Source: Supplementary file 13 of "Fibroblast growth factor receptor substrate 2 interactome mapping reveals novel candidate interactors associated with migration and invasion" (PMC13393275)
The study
The authors study FRS2, an adaptor protein that binds FGF receptors, in cultured cells of medulloblastoma, a childhood brain tumour. They look at where FRS2 sits in the cell, which proteins are near it, and what changing its level does to cell behaviour.

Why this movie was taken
It is one of five live recordings (files 9-13) of human UW228 medulloblastoma cells stably expressing FRS2 fused to the fluorescent protein mNeonGreen (shown in grey/white) together with the nuclear marker mCherry-Nuc (red). Cells are in collagen IV-coated wells in complete medium, with no added growth factor mentioned. Single-panel widefield imaging, 40x objective, one frame every 3 min; the printed clock runs from 0 to 192 min. Scale bar 50 µm. The files have no individual captions, so which feature this one was chosen to show, and whether the cells are the sorted high-expressing population, is unsure.

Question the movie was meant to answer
Where in living cells is tagged FRS2 found, and does its distribution change over time?

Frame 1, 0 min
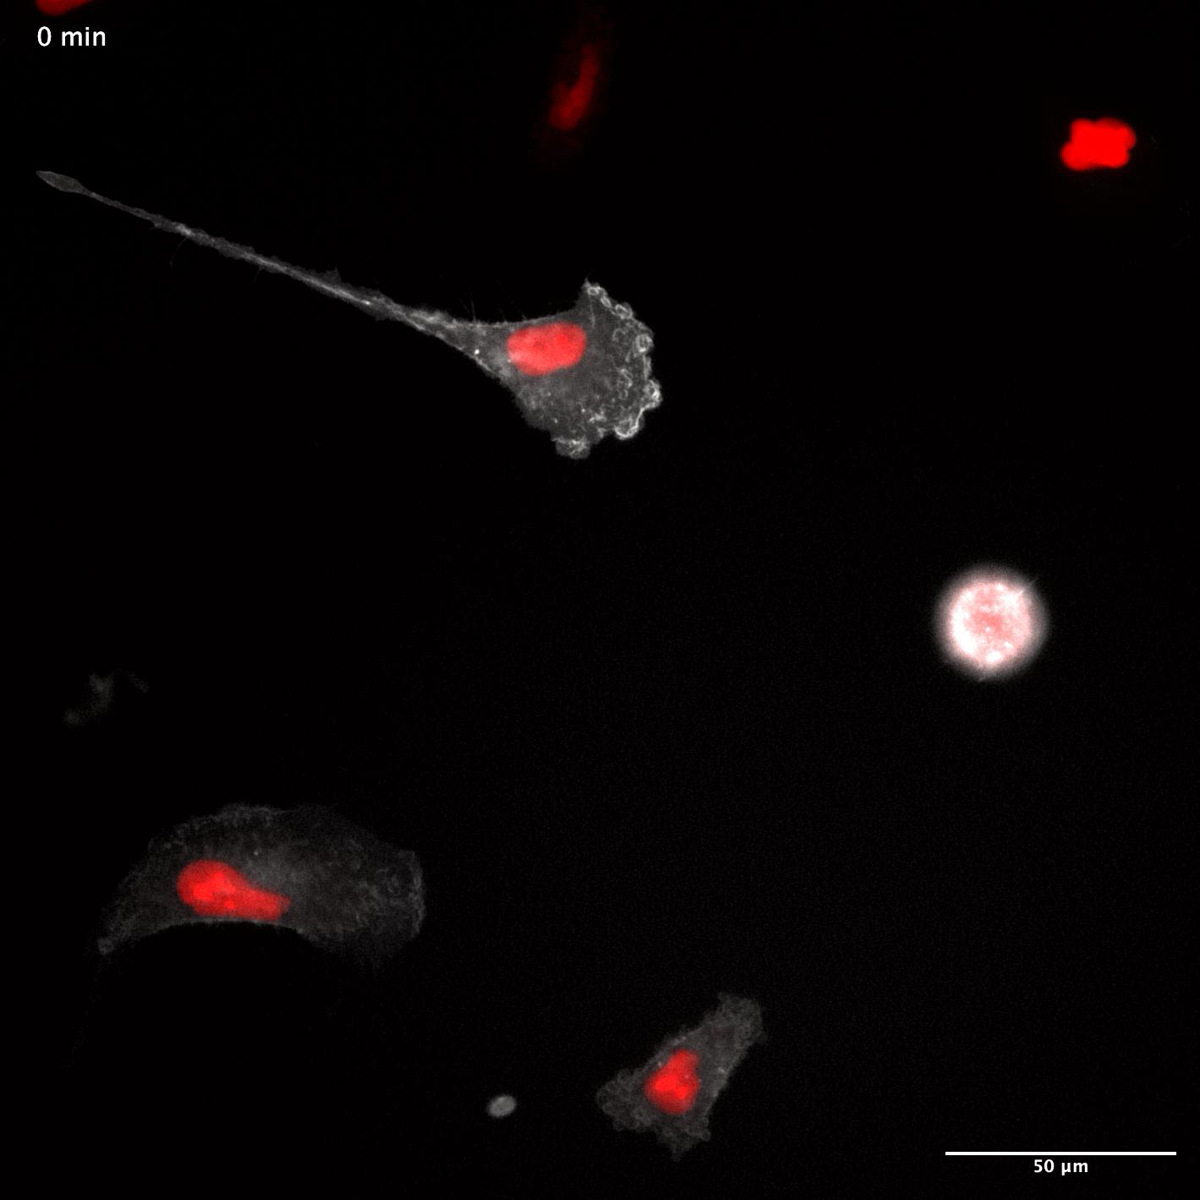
FRS2 is the adaptor that links FGF receptors to the RAS-MAPK pathway. From other work, an N-terminal myristoyl group anchors it to the inner face of membranes, its PTB domain binds the receptor, and its phosphorylated tyrosines recruit GRB2 and SHP2. These UW228 cells crawl on collagen IV with no added growth factor mentioned, so the movie asks where tagged FRS2 sits as the cells move and change shape.

FRS2-mNeonGreen already outlines the cell surface, as expected for a membrane-anchored protein. The most polarised cell carries it along a tail about 100 µm long, on fine lateral filaments, and most strongly in the curled ruffles of its broad, probably leading, edge. Folded membrane stacks more signal in widefield, so this brightness need not mean active recruitment. Small puncta inside the cell may be endocytic vesicles. The crescent-shaped cell and the small spread cell show the same pattern more dimly, and some nuclei have no visible FRS2 around them, so expression varies.

One cell is rounded, with mCherry-Nuc spread through much of its body and a few thin fibres at its edge. It is probably in mitosis with its nuclear envelope open, though a detached or dying cell could look similar; division or respreading would decide.

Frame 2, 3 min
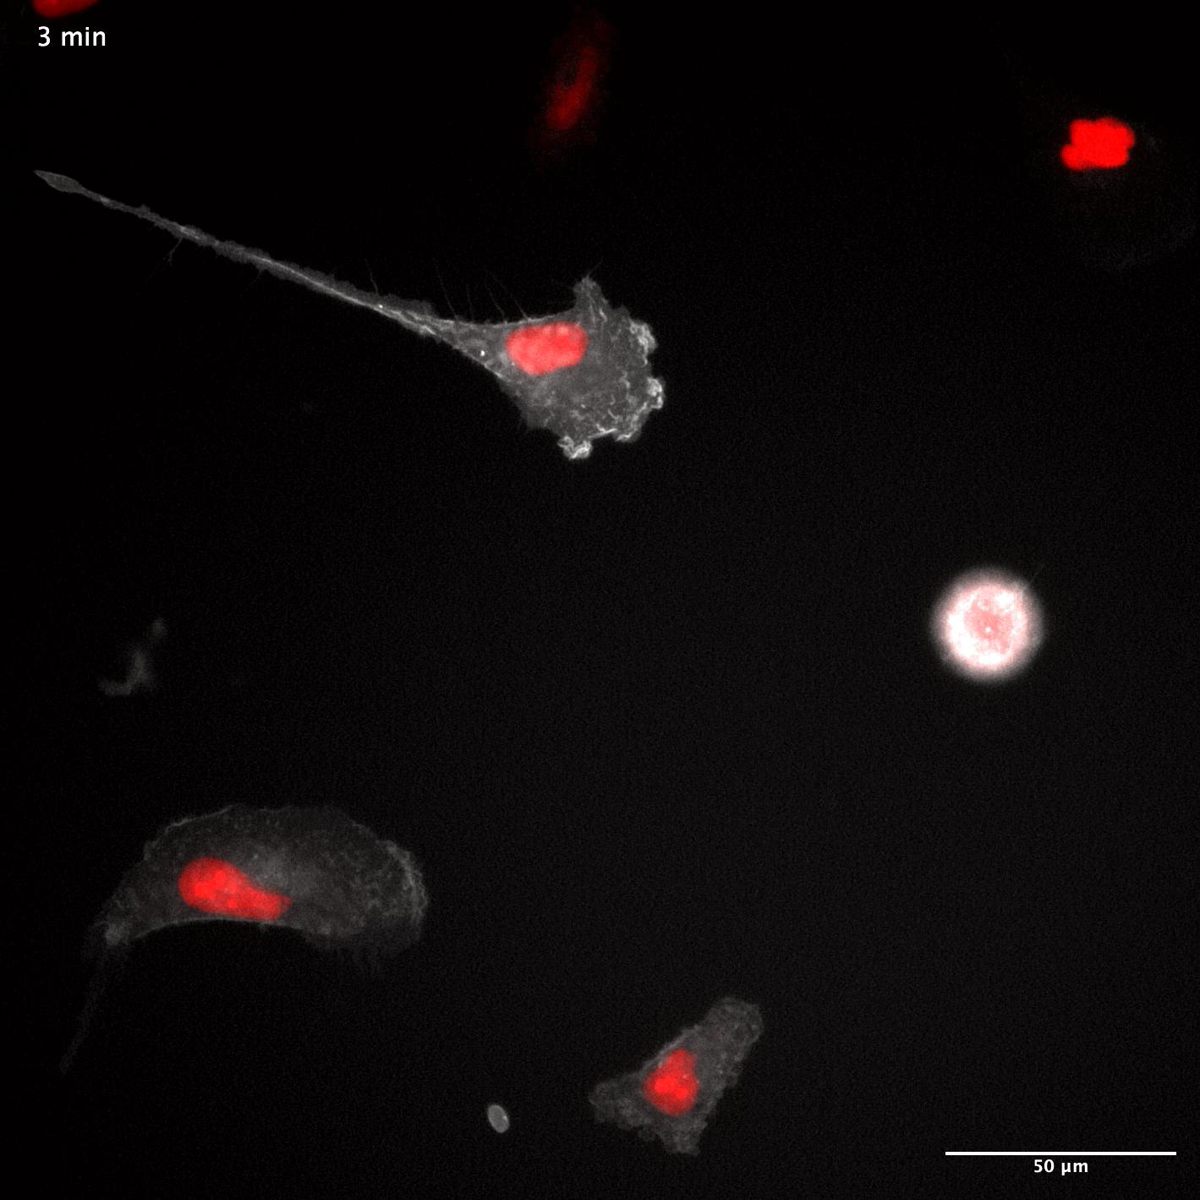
The cells are remodelling their membrane edges faster than they travel. In the polarised cell the nucleus and tail tip barely move in 3 min, while the folds on its already lobed front rearrange: those on one side lobe tighten and brighten, a straight fold appears across the gap beside it, and the thick fold on the next lobe thins out. Probably actin-driven folds are rising and collapsing while adhesions hold the cell in place. FRS2 stays on the membrane through this, so its bright spots follow the folds, as expected if it is carried with them.

Lateral filaments on this cell and a thin trailing process on the crescent cell are now clearer. Both may be filopodia or retraction fibres, but the background also brightened, so a focus or contrast change may have revealed them. A faint cell outline also appears around the lobed nucleus at upper right, so that cell is a low expresser rather than clearly FRS2-negative.

The rounded cell has neither divided nor respread; its dimmer centre does not settle mitosis versus detachment.

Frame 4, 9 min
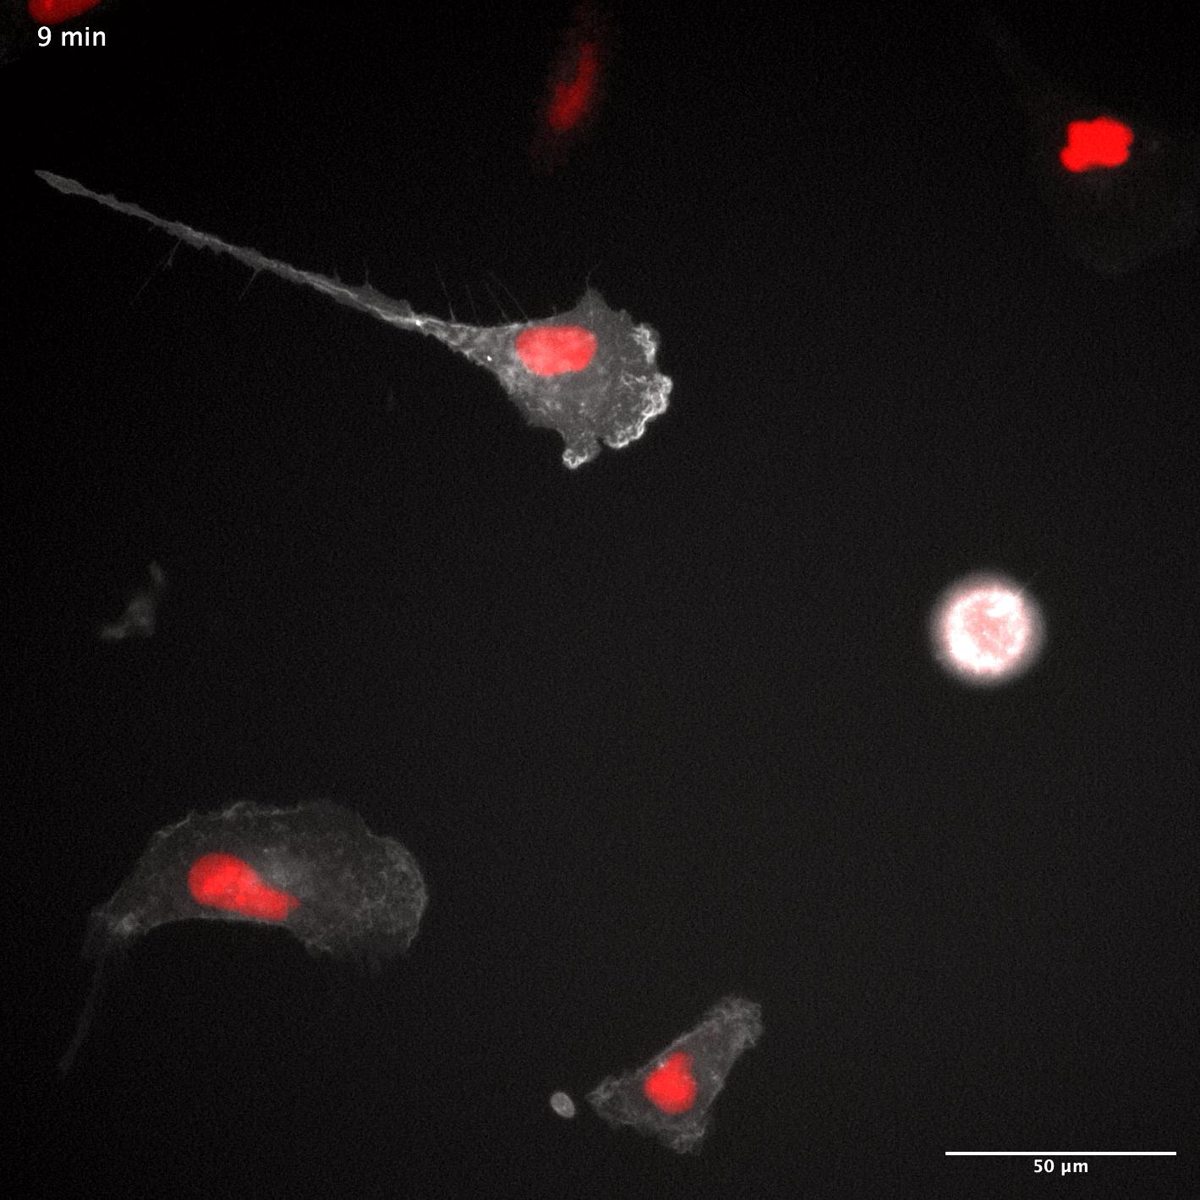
The polarised cell is now crawling, and the broad, ruffled end is its front. Its nucleus and front margin have each moved forward about 2 µm in 6 min while the tail tip has stayed put, so adhesion at the rear probably still holds and the tail is being stretched. The small spread cell has not shifted, which argues against stage drift.

At the front, the separate clumps have reorganised into scalloped folds, with a notch setting off one lobe. Protrusion is probably local, with neighbouring stretches of edge extending and folding independently. FRS2 remains brightest on these folds, still consistent with stacked membrane rather than recruitment. The corner beside the front has narrowed, leaving a thin strand that is probably a retraction fibre.

In the crescent cell, the nucleus moves about 2 µm toward the broad end although the outer margin there barely advances, so the nucleus is being repositioned inside the cell. The rounded cell has neither divided nor respread.

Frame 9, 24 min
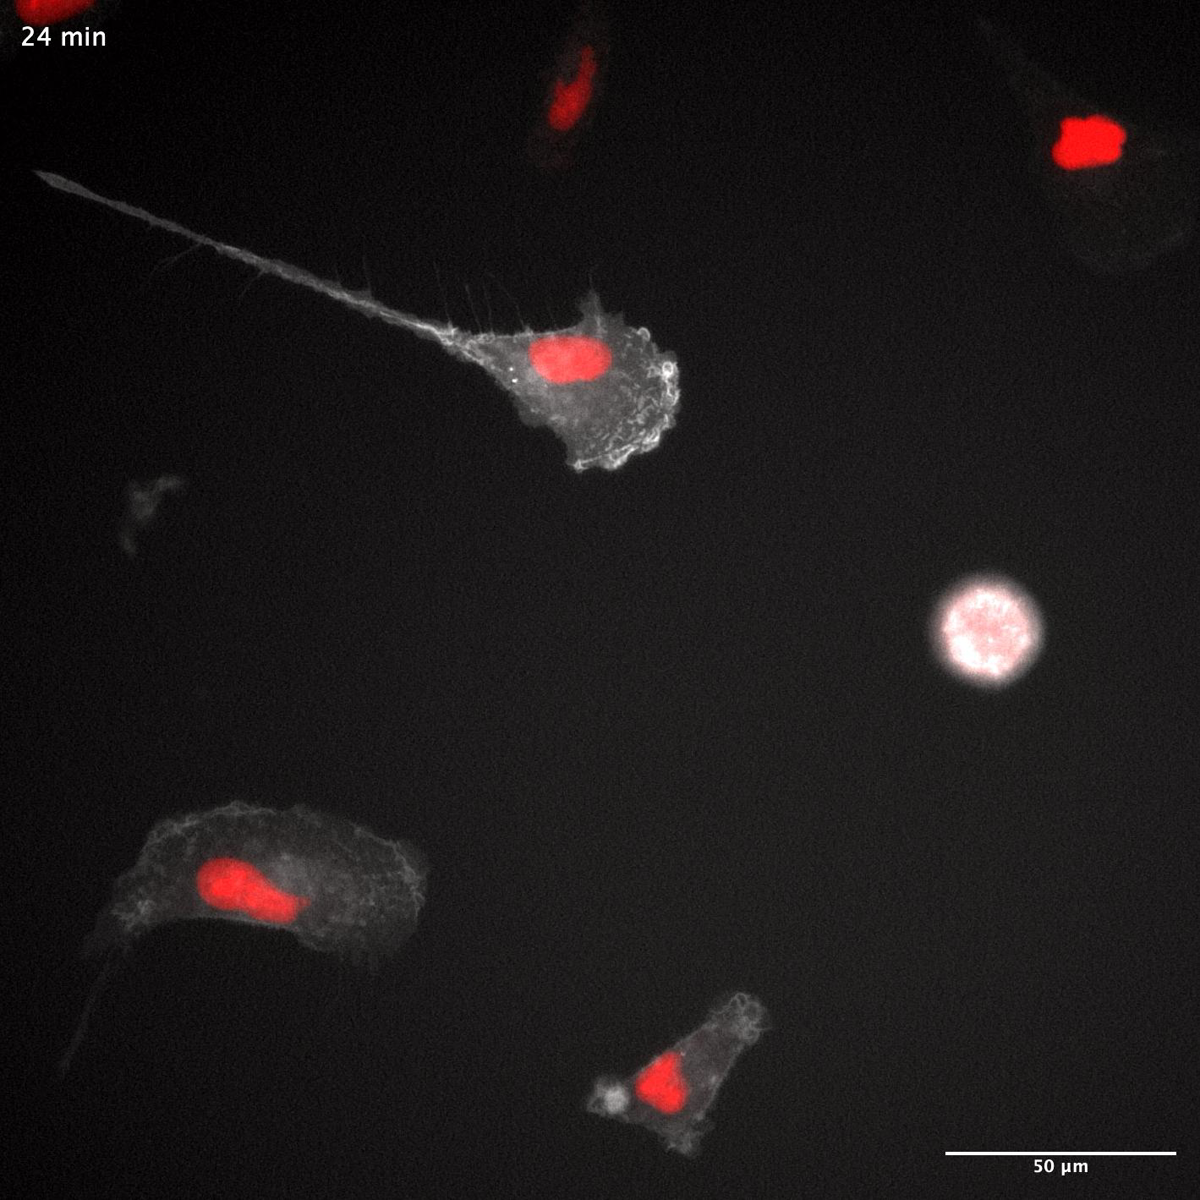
The polarised cell keeps advancing while its rear stays anchored. Over 15 min its nucleus moves forward about 3 µm and the front margin about 2 µm, but the tail tip holds and the tail thins, which fits stretching under tension. At the front, the notch fills and the separate lobe joins the main margin. FRS2-bearing folds now also lie as short curved ridges several micrometres behind the edge. Probably ruffles rise at the margin and fold back over the dorsal surface, carrying FRS2 with them, though macropinocytic cups or new ruffles forming there would look similar.

In the crescent cell, the rear body draws in and the nucleus moves about 2 µm forward while the front margin stalls, and the trailing fibre stays attached.

An FRS2-positive particle about 5 µm across, probably a cell fragment, reaches the small cell and shifts along it. The bright spot at that cell's corner is therefore probably this particle, not FRS2 accumulation.

The rounded cell remains round and undivided, so its state is unresolved.

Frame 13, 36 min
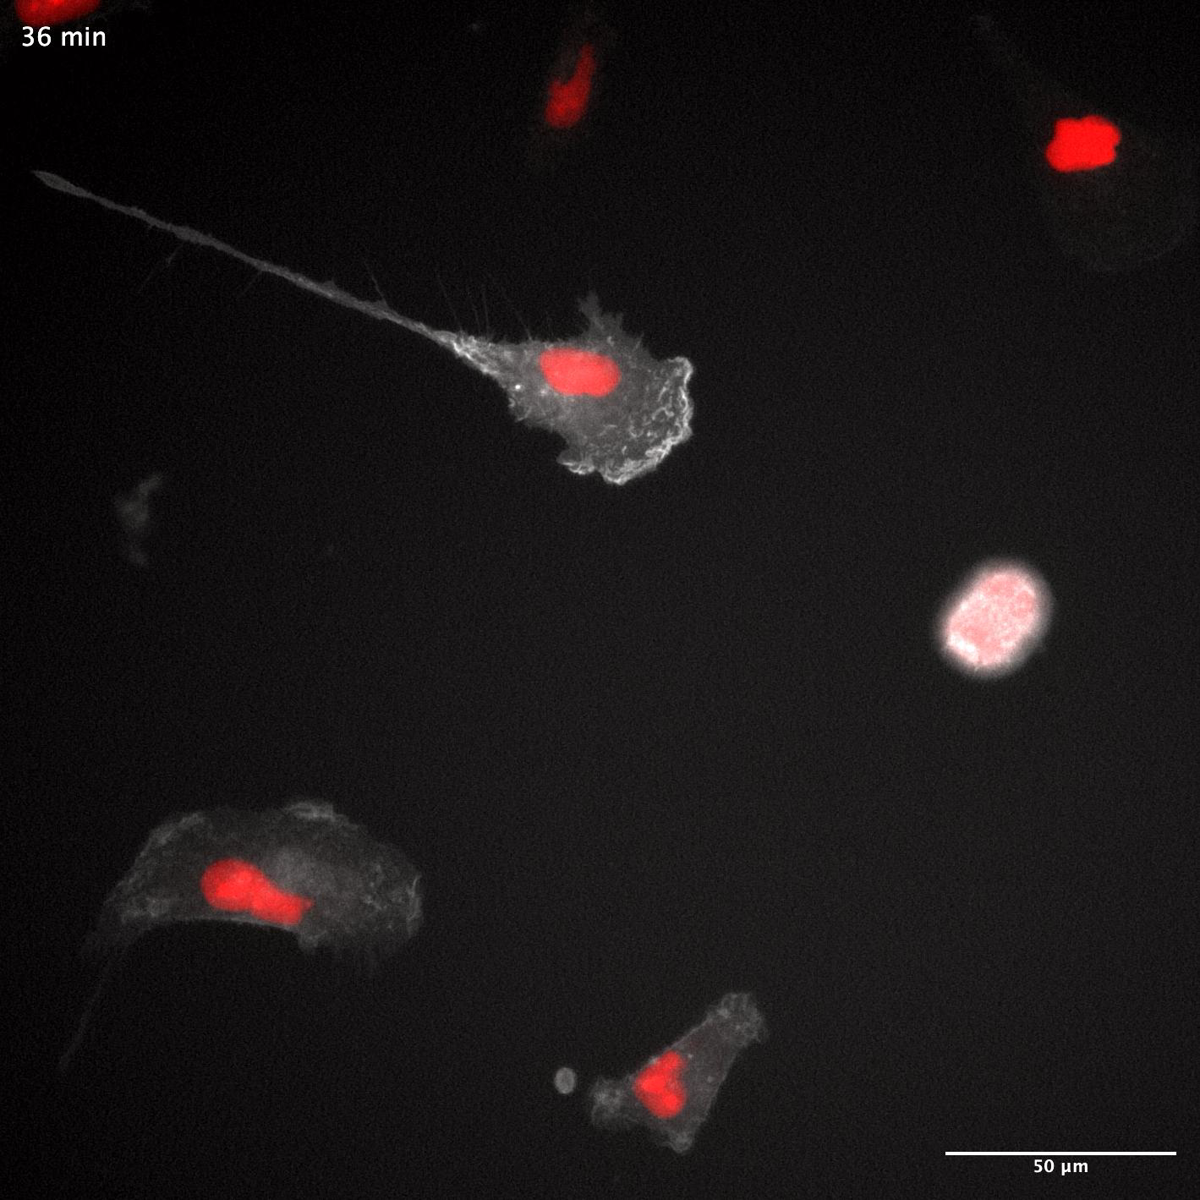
The rounded cell is probably entering anaphase. It stays spherical, about 23 µm across, through 33 min, then within 3 min becomes an oval of roughly 27 by 21 µm. That abrupt stretch fits spindle elongation pushing the poles apart, and favours mitosis over a dying cell. No furrow or separated chromosome masses are visible, and mCherry-Nuc still fills the body, so a furrow next would settle it.

The polarised cell keeps crawling: its nucleus and front each advance about 3 µm while the tail tip holds. FRS2-rich folds gather into a more continuous ridge along the front, while the flank between it and the side spike becomes concave and fold-free, so protrusion is probably focusing on one sector.

In the crescent cell, an FRS2-bearing ruffle band forms along the front around 27–30 min and collapses without advance; another rises on the convex side.

The particle detaches from the small cell and the corner dims, confirming that it caused the bright spot.

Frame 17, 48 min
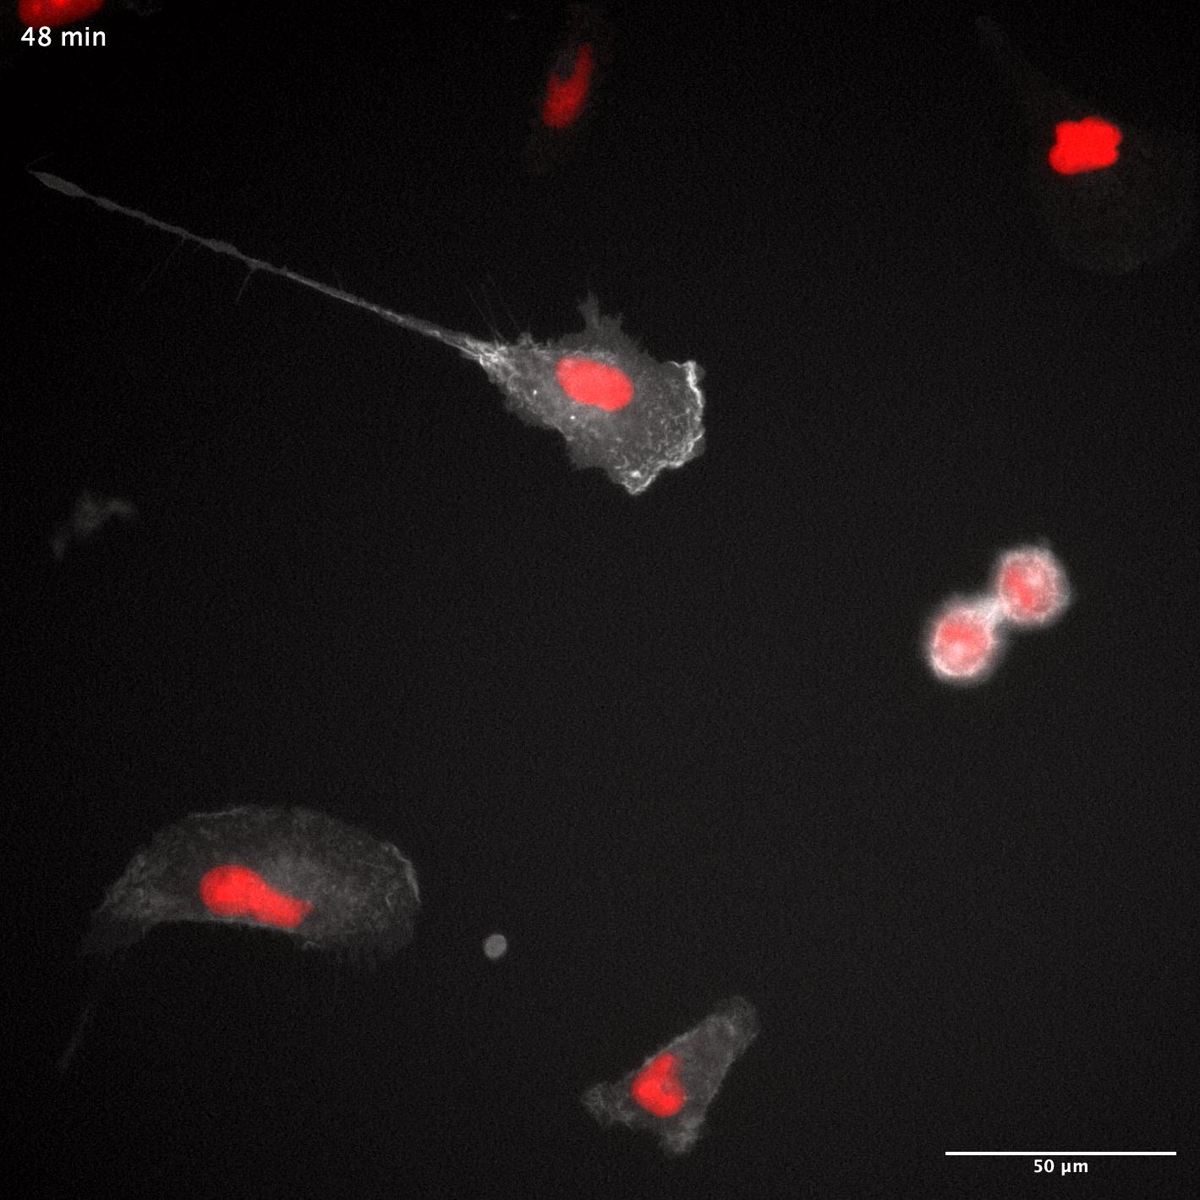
The rounded cell divides, confirming mitosis. A furrow cleaves it within 3 min of elongating, and by 42 min two round daughters, each about 15 µm wide, sit about 19 µm apart. They then hold that spacing, still joined by a bridge, so final separation (abscission) is not visible. The furrow was probably driven by an actomyosin ring.

FRS2 marks both daughters' rims and the bridge, so both inherit it. Its bridge signal could simply reflect crowded membrane. By 48 min mCherry-Nuc has gathered from a diffuse signal into a central mass in each daughter, probably because nuclear envelopes are reforming and importing the marker.

The polarised cell's nucleus moves forward about 4 µm and its front about 2–3 µm, while the tail tip holds and the tail thins into a beaded strand. The front's lower lobe retracts, leaving FRS2-rich ruffles on a narrower margin. The crescent cell's nucleus stays put as its convex-side ruffle flattens, another ruffle without lasting advance.

